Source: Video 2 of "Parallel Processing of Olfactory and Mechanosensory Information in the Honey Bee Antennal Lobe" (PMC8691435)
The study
The authors use two-photon calcium imaging in living, mounted honey bees (Apis mellifera) to test how the antennal lobe, the first olfactory brain centre, behaves during air and odor stimuli to the antennae.

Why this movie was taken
It belongs to the experiment combining airflow with an odor. Left panel (LF-3Hex): slow airflow, 0.25 m/s; right panel (HF-3Hex): fast airflow, 1.8 m/s; the same outlines appear in both. In the protocol air lasts 6 s, and 3-hexanol is added 1.5 s after air onset for 3 s without changing total flow. Projection neurons are loaded with the calcium dye fura2-dextran. Colour gives relative fluorescence change in % (bar about -35 to 35), with sign inverted so that yellow means calcium rise and dark blue a fall. Red outlines with numbers are identified glomeruli. Imaging was at about 10 frames per second, field about 280 µm; no clock is printed, and movie playback timing and any trial averaging are not stated.

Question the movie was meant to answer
Does calcium activity in each glomerulus change during airflow and during added odor, in which direction, and does this depend on airflow speed?

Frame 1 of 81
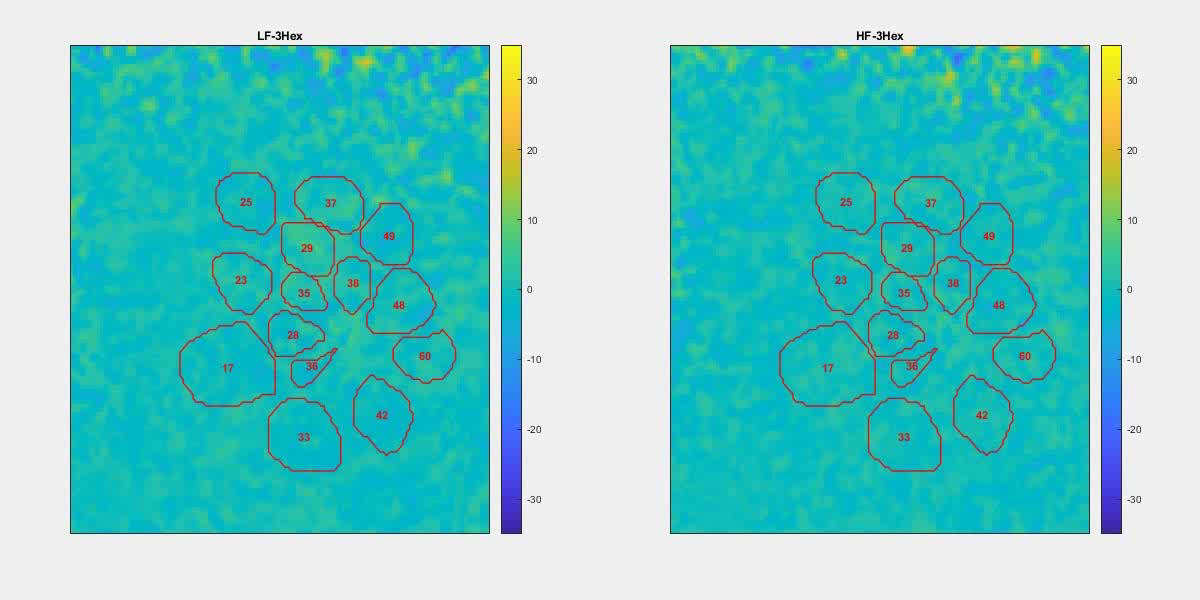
The honey bee antennal lobe sorts smell through about 160 glomeruli, knots of neuropil where axons of olfactory receptor neurons from the antenna meet projection neurons and local interneurons. In insects generally, receptor neurons expressing the same odorant receptor converge on one glomerulus, so an odor becomes a pattern of active glomeruli. Local interneurons, many of them GABAergic, reshape that pattern before projection neurons carry it to the mushroom bodies and lateral horn. Fura2-dextran sits in the projection neurons here, so the signal reports calcium in the lobe's output cells, a slow proxy for their firing. Antennae also carry mechanosensory neurons, so moving air alone could alter this output, and the experiment compares slow and fast air before, during and after 3-hexanol.

At present the projection neurons are near their resting calcium level: almost all fourteen outlined glomeruli lie within a few percent of zero at both speeds, with no coherent pattern. Glomerulus 29, and less clearly part of 37, sits slightly higher in the slow-air panel, which may be spontaneous activity or baseline fluctuation. The strong speckle beyond the outlined glomeruli is probably noise from weakly labelled tissue, where small photon changes become large percentages.

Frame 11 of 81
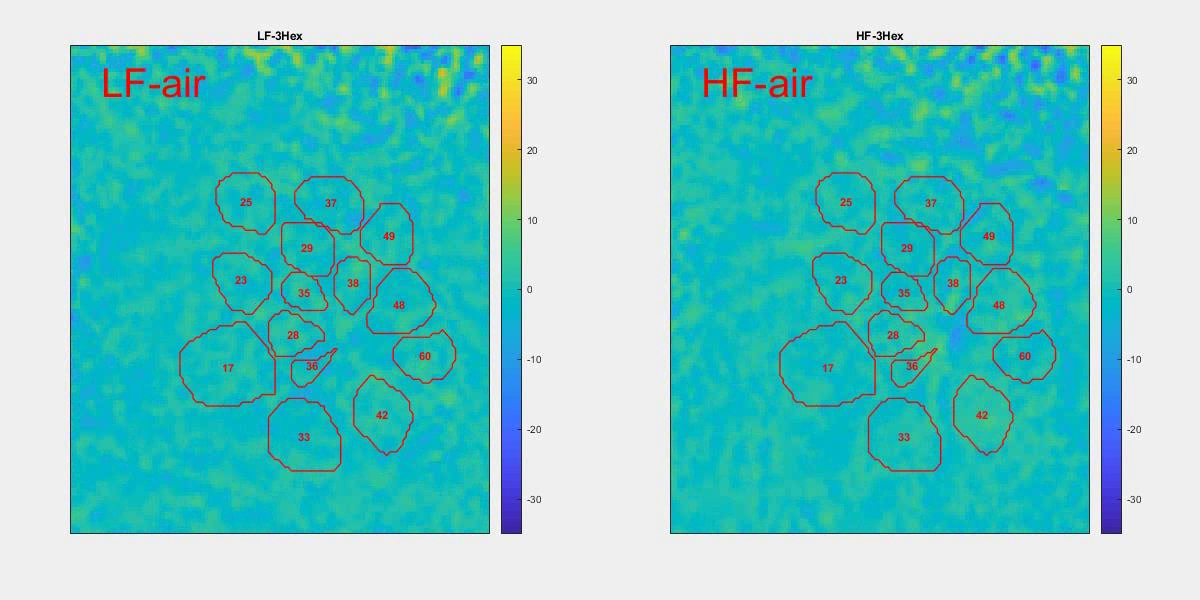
The projection neurons stay at rest up to the start of airflow: the air labels have just appeared, yet no outlined glomerulus shows a sustained calcium change at either speed. The slight elevation in glomerulus 29 in the slow-air panel faded almost at once, before any air, which supports a baseline fluctuation over a lasting difference in activity.

This flat start does not mean the lobe ignores air. Antennal bending must first be transduced into spikes, relayed to the lobe (directly or through local interneurons), and then alter projection neuron firing enough to shift bulk calcium, so a response may need a few more frames.

With fast air, a small low patch between glomeruli 38, 48 and 36 sits beside a slightly raised spot near 28 and 36. Such a pairing could be a tiny brain movement as air hits the antennae, or noise; only persistence within a glomerulus would suggest a neural response.

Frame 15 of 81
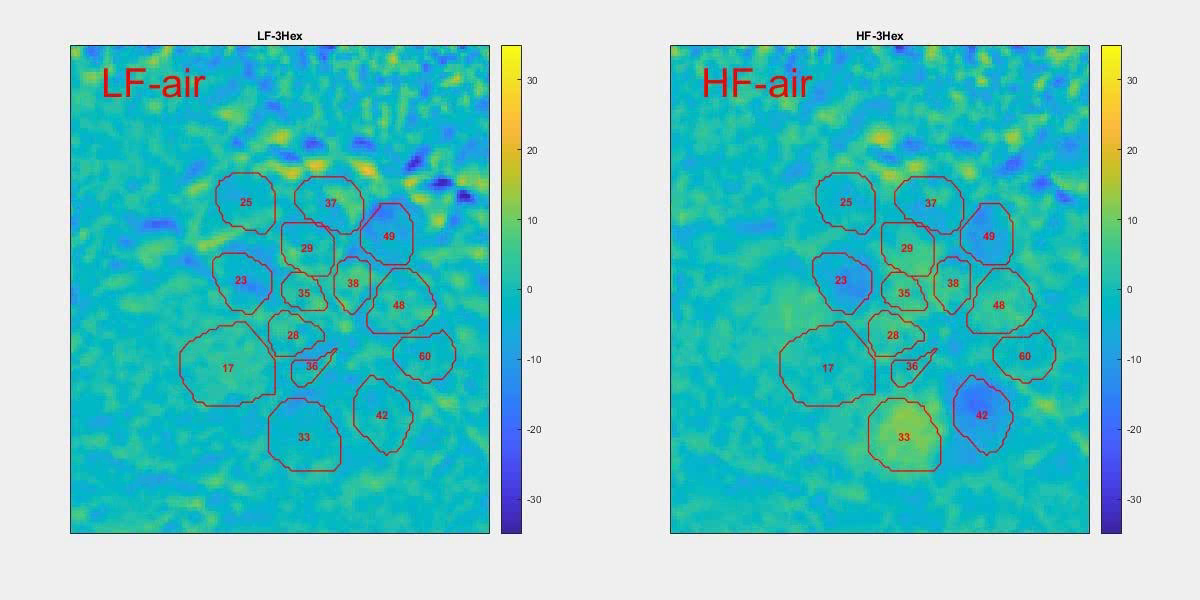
Projection neurons now respond to moving air alone, before any odor, and in opposite directions in different glomeruli. With fast air, glomerulus 33 rises to roughly 10% while its neighbor 42 falls by a slightly larger amount; both changes build over successive frames. Glomeruli 23 and 49 also dip, and 29, 35 and 48 edge up. Slow air already lowers 49 almost as far and 23 about half as far, but leaves 33 and 42 near baseline, so speed matters for some glomeruli more than others.

The rises suggest added excitation, from antennal mechanosensory neurons or from receptor neurons that themselves sense flow. The falls suggest that spontaneous firing is suppressed, probably by inhibitory local interneurons. Leftover odor in the airstream is less likely, because the study's air-only movie shows the same early map.

Just after air onset, both panels briefly showed paired high and low edges, fitting a brain jolt. The later signals instead fill whole glomeruli and persist, which favors neural activity. The earlier patch beside 36 intensified during that jolt, so it was probably movement; a small rise in 28 with fast air, already shrinking, may be too.

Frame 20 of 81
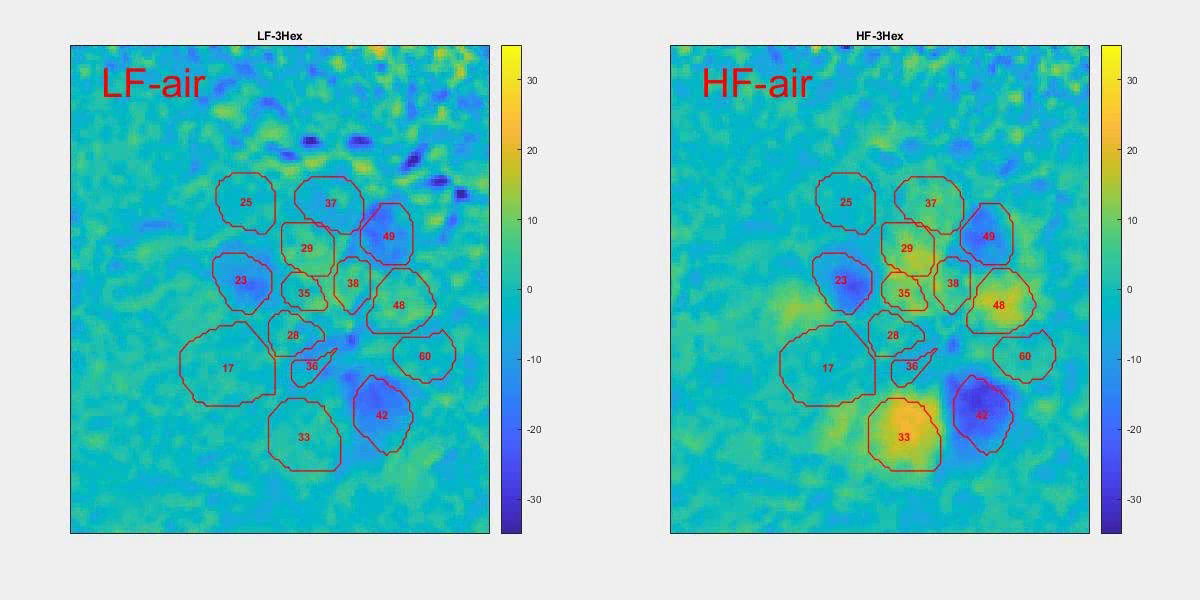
Airflow is now driving a clear pattern of excited and suppressed glomeruli, still without odor. Suppression is shared by both speeds, while strong excitation needs fast air so far. With fast air, projection neurons in 33 reach about 15%, over 20% in the core, mostly early in the interval and then more slowly. Glomerulus 48 joins at about 12%, 29 and 35 at about 10%, 37 climbs to 6% after a slight dip, and 42 sinks to about -25%.

With slow air, 42 also falls, later and to only about -15%. Glomeruli 23 and 49 are suppressed nearly as much as with fast air, but 33 stays at baseline and 29, 38 and 48 rise only modestly. Glomerulus 37 goes the other way, falling by about 5%, so speed can reverse the sign of a response, perhaps because weak flow recruits inhibition there before enough excitation.

Inhibition probably engages sooner, or at lower flow, than the input exciting 33. Similar dips at both speeds could mean that spontaneous firing in 23 and 49 is almost silenced, leaving little further to lose. The gradual falls fit calcium being cleared while spike-driven entry drops.

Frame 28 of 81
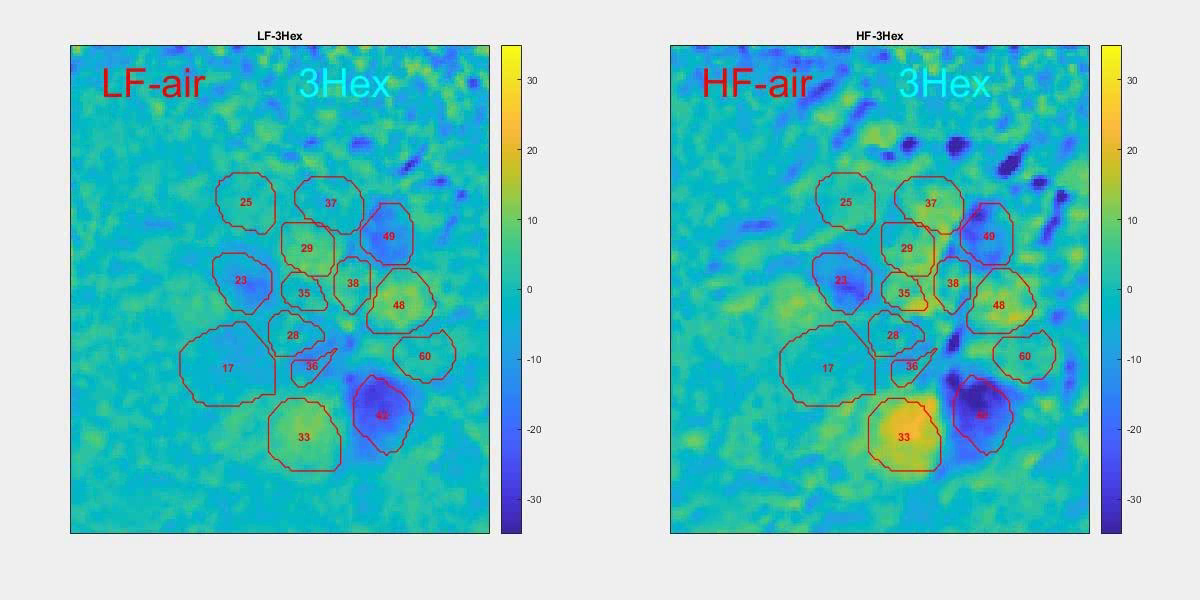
Slow air now recruits glomerulus 33 as well, before the odor label appears: its projection neurons climb from baseline to nearly 10%, while 48 rises to about 10% and 42 sinks to nearly -25%. So slow flow does excite 33; the drive is weaker and later, perhaps because gentler antennal input takes longer to build up. Slow air thus evokes a delayed, fainter version of much of the fast-air pattern. It also lowers 36 to about -8%, and 17 has begun to drift down.

With fast air, 33 levels off near 15%, brighter in its core, 42 holds near -26%, and 29 relaxes from about 10% to 6%, possibly through adaptation or growing inhibition.

3-hexanol is now labelled as on, but no glomerulus shows a clear new response at either speed. Odor must still reach the antenna and bind receptors before projection neuron calcium can follow. Narrow high and low edges around 49, 35 and 38 in fast air probably reflect a small brain shift, so the darkening at the edge of 42 may be partly movement.

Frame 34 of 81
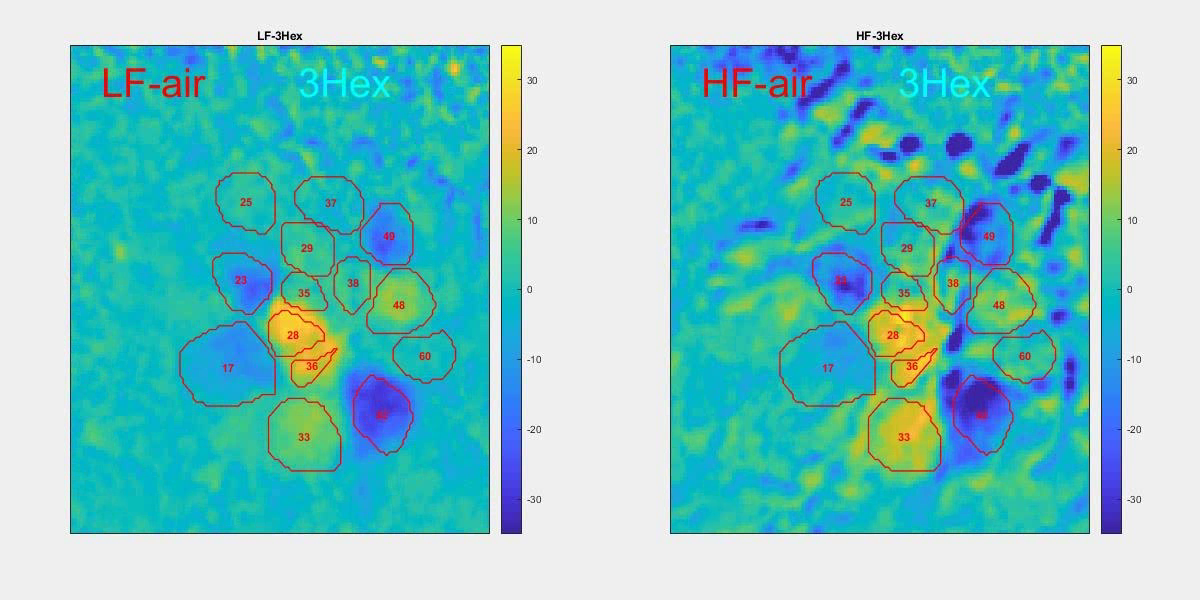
3-hexanol has now reached its receptors and recruits a new pair of glomeruli, 28 and 36, on top of the ongoing air pattern. With fast air, projection neurons in both jump from near baseline to about 20% within one frame, roughly 0.4 s after the odor label; 36 peaks near 25% a frame later and eases to about 20%, perhaps through adaptation or lateral inhibition, while 28 barely relaxes. With slow air the pair starts three to four frames later and reaches a similar height. There 28 leads 36 by about half a frame, too little to prove a separate latency, since 36 also has to climb out of its air-driven dip.

Airspeed therefore shifts odor timing more than early strength. Slower transport to the antenna probably explains most of the lag: at the two stated speeds, about 11 cm of travel would be enough. The abrupt rise contrasts with the gradual air responses and fits strong, synchronous receptor neuron input.

The air map survives: 33 stays raised, more with fast air, while 42, 23 and 49 remain suppressed. Yet 37 slips with fast air, and 29 with slow air, as the odor arrives, an early hint of odor-recruited inhibition. Glomerulus 17 sinks slightly with slow air, but this drift begins before 28 responds there, so odor-driven inhibition cannot explain its start.

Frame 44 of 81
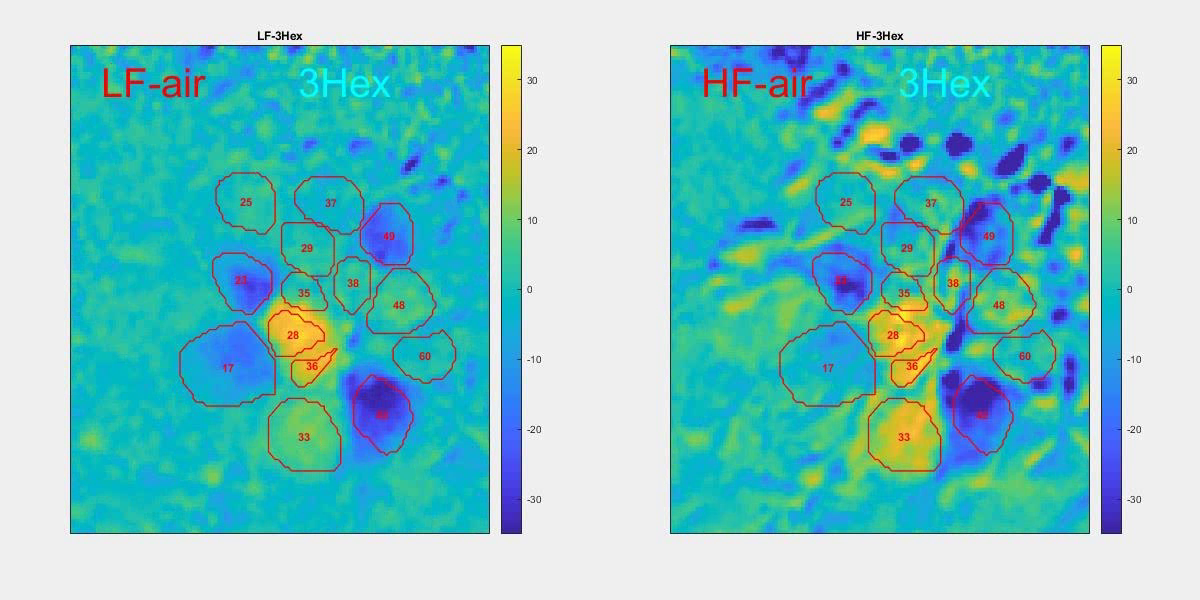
The lobe has settled from the odor's onset into a steady phase in which 28 and 36 stay excited while much of the surrounding air map is pushed down. Projection neurons in 28 hold near 20% at both speeds, and 36 stays close to that, so any adaptation is partial; slow calcium clearance could still hide some decline in firing.

With slow air, 23 falls from about -13% to -18% and 49 from -15% to -20%, while 48 drops from about 10% to 5%. In the study's air-only movie, slow air leaves 23 near -11% and 48 at 8% at this stage, so the odor, and not merely a slowly building air effect, accounts for much of this. Glomerulus 17 reaches about -11%, deeper than its air-only drift of about -5%.

With fast air, 33 and 42 hold, but 29, 37 and 35 have slipped to just 2-4%, against 10-15% with air alone, and 23 and 49 sit lower. Odor-recruited local interneurons probably impose this suppression on excited and already suppressed glomeruli alike, sharpening the contrast between 28 and 36 and the rest. Movement-like edges around 29, 35 and 38 with fast air blur its exact size, but the slow-air panel, with much less movement, shows it too.

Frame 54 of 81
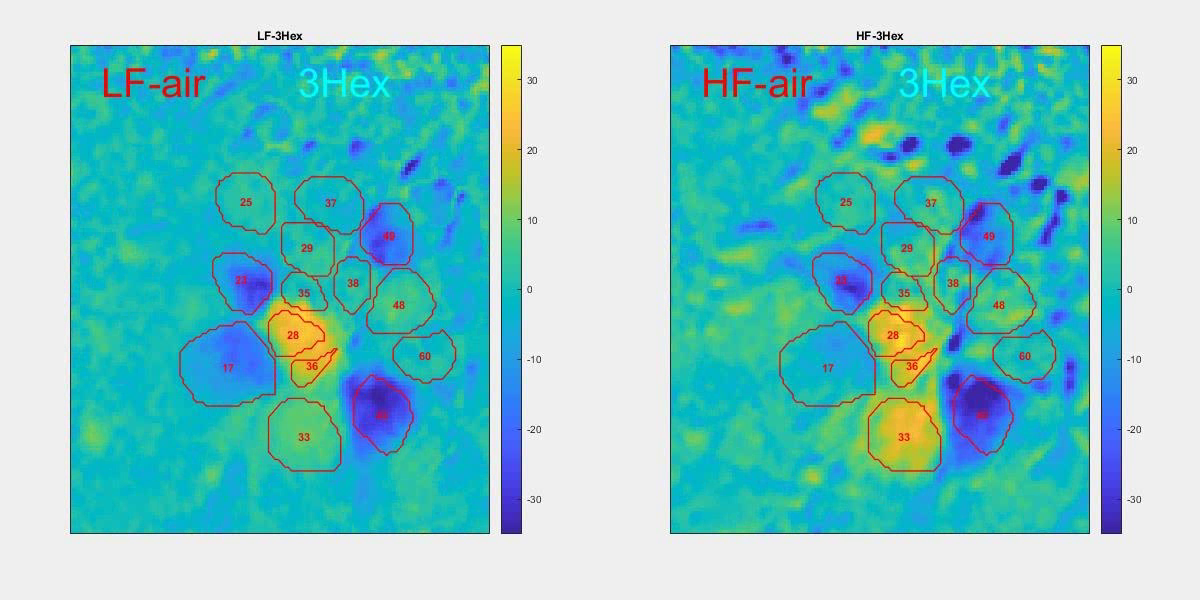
The antennal lobe holds its combined air-and-odor pattern, with no glomerulus newly recruited or released at either speed. Projection neurons in 28 stay just above 20% and 36 remains raised a little below that, so receptor input and local inhibition are probably close to balance, although bulk calcium would miss fine changes in spike timing.

Suppression levels off too. With slow air, 17 stays near -12%, 23 near -19% and 42 near -28%, so the deepening has nearly stopped, and 29 and 48 stay held down. Glomerulus 17 is much less suppressed with fast air, about -4%. In the air-only movie it lies near -6% with slow and -4% with fast air, so slow flow alone explains only part of the dip; odor-driven inhibition, offset by stronger drive in fast air, may add the rest, though baseline drift is possible. The excitation of 33 still favors fast air, about 17% against 7%.

With fast air, the narrow movement-like edges near 38 soften slightly while the core of 42 stays low, which supports true suppression there. Small easing in 49 is too brief to call recovery.

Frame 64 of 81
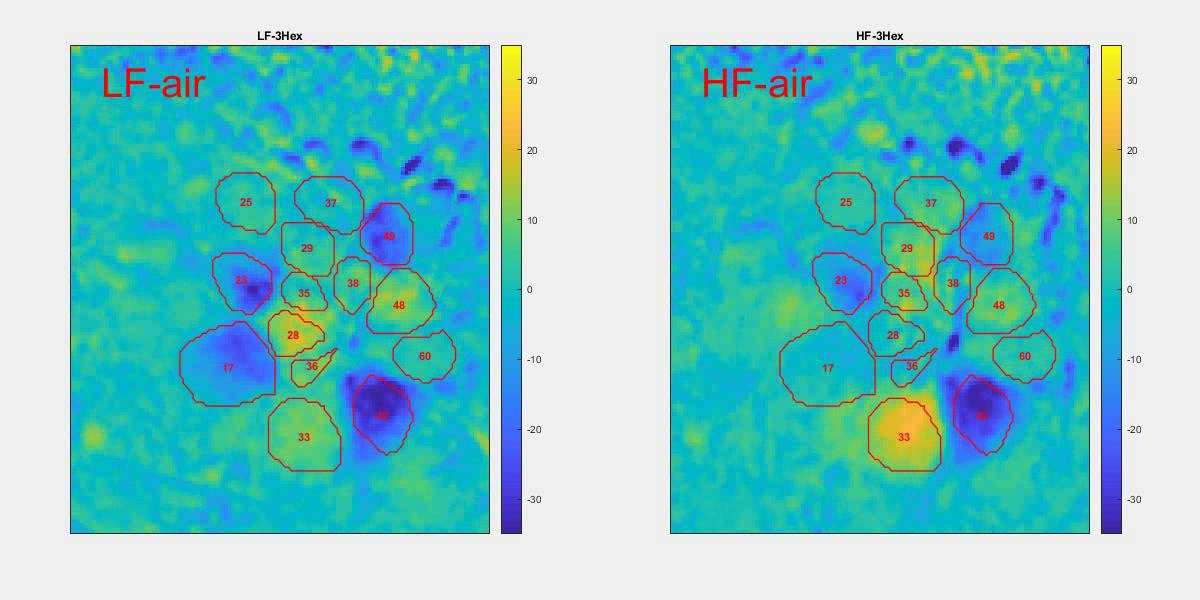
The lobe is losing its odor response while the air map continues. 3-hexanol is no longer labelled, and with fast air the projection neurons in 28 and 36 fade almost together, both near baseline by now. With slow air, 28 holds about four frames longer and has only now dropped to about 15%, with 36 slightly ahead of it at 8%. The onset lag thus returns at offset, which favors slow odor transport and clearance at the antenna over a slower neural response.

Excitation of 33 and suppression of 42 persist, so they depend on ongoing air and not on the odor. With fast air, 29 rises from about 4% to 9% as 28 falls, 37 and 35 edge up, and 23 and 49 partly recover. This fits release from odor-driven inhibition, since the air-only movie has no such step in 29 or 37 at this time; easing brain movement could contribute near 29's edge.

With slow air, 48 turns up from about 6% to 8% just as 28 starts to fall, so release may be starting there too. Glomerulus 17 stays suppressed, near -14%, but odor is still clearing.

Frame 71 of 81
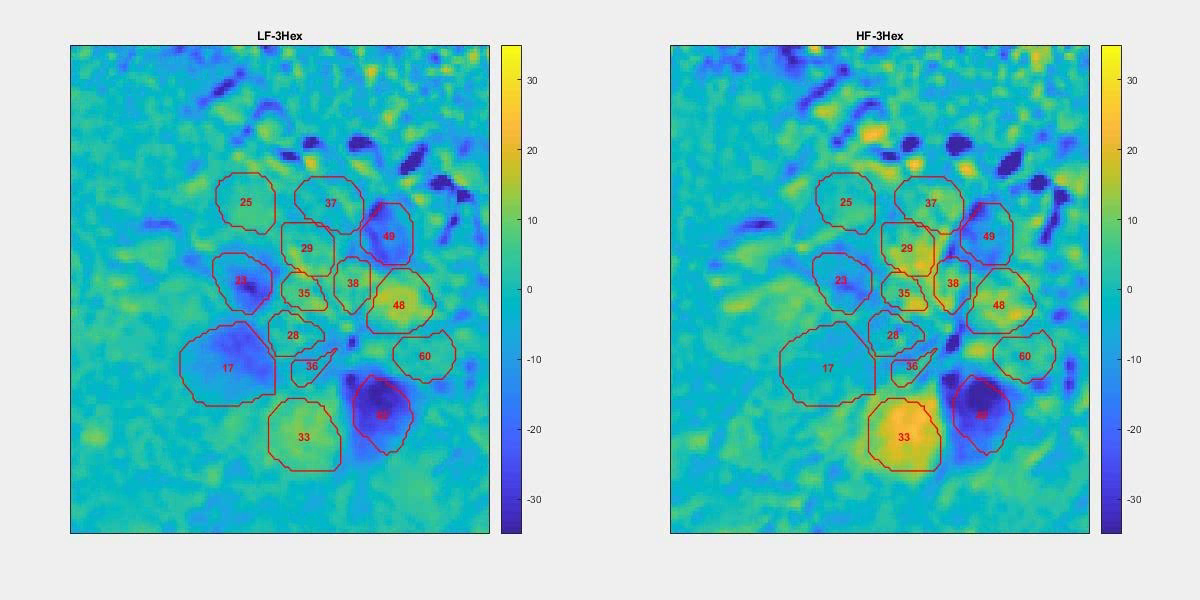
The lobe has finished shedding the odor response and is nearly back to its air pattern. With slow air, projection neurons in 28 decline gradually to baseline, much more slowly than their abrupt onset or their fall with fast air, probably because odor lingers at the antenna and calcium takes time to clear. Glomerulus 48 rises to about 10% as 28 empties, fitting release from odor-driven inhibition. Release is incomplete: with slow air, 23 recovers only from about -19% to -16%, and 17 stays near -12% after 28 has emptied, about twice its depth in the air-only movie. Odor-evoked inhibition that outlasts its trigger, or drift between recordings, could explain this.

The air labels have just disappeared, yet 33 remains at about 18% with fast air and 8% with slow, and 42 stays deeply suppressed at both speeds. This fits the delay seen at air onset: airflow, firing and calcium need time to relax.

With fast air, paired high and low edges sharpen before the label vanishes, indicating brain movement, so small apparent gains near the edges of 29, 35 and 38 are unreliable.

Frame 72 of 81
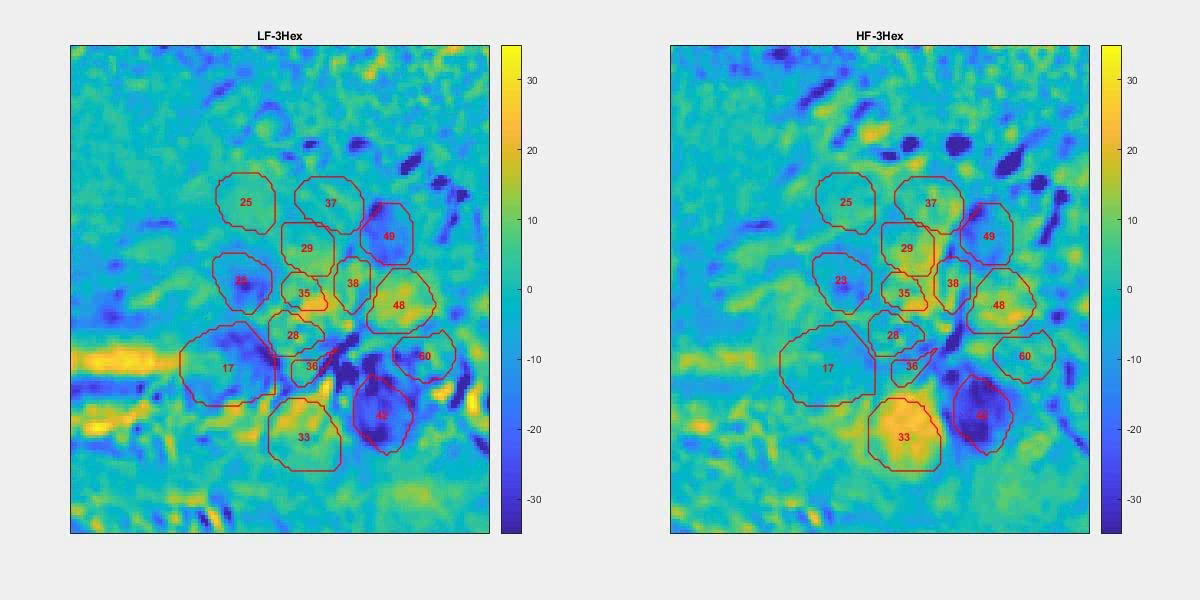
The bee's brain appears to jolt as airflow ends, briefly masking projection neuron calcium, mainly in the slow-air panel. Within one frame, streaks of high and low signal cross 17, 36, 60, 42 and the top of 33, and run into tissue outside the outlined glomeruli. Calcium in projection neurons would not follow such bands, whereas tissue shifting during a line-by-line scan would. The antennae springing back, or a reflex muscle contraction triggered by the loss of wind, could cause this. A fainter streak beside 17 with fast air suggests a smaller jolt there.

The patchy signal in 17, the dip in 60 and the bright edges of 33 and 35 with slow air therefore should not be read as activity. Where the map is less disturbed, the air response has not yet relaxed: 33 stays near 20% with fast air, 42 remains deeply suppressed, and 23 and 49 stay low at both speeds. Neural offset is still to come.

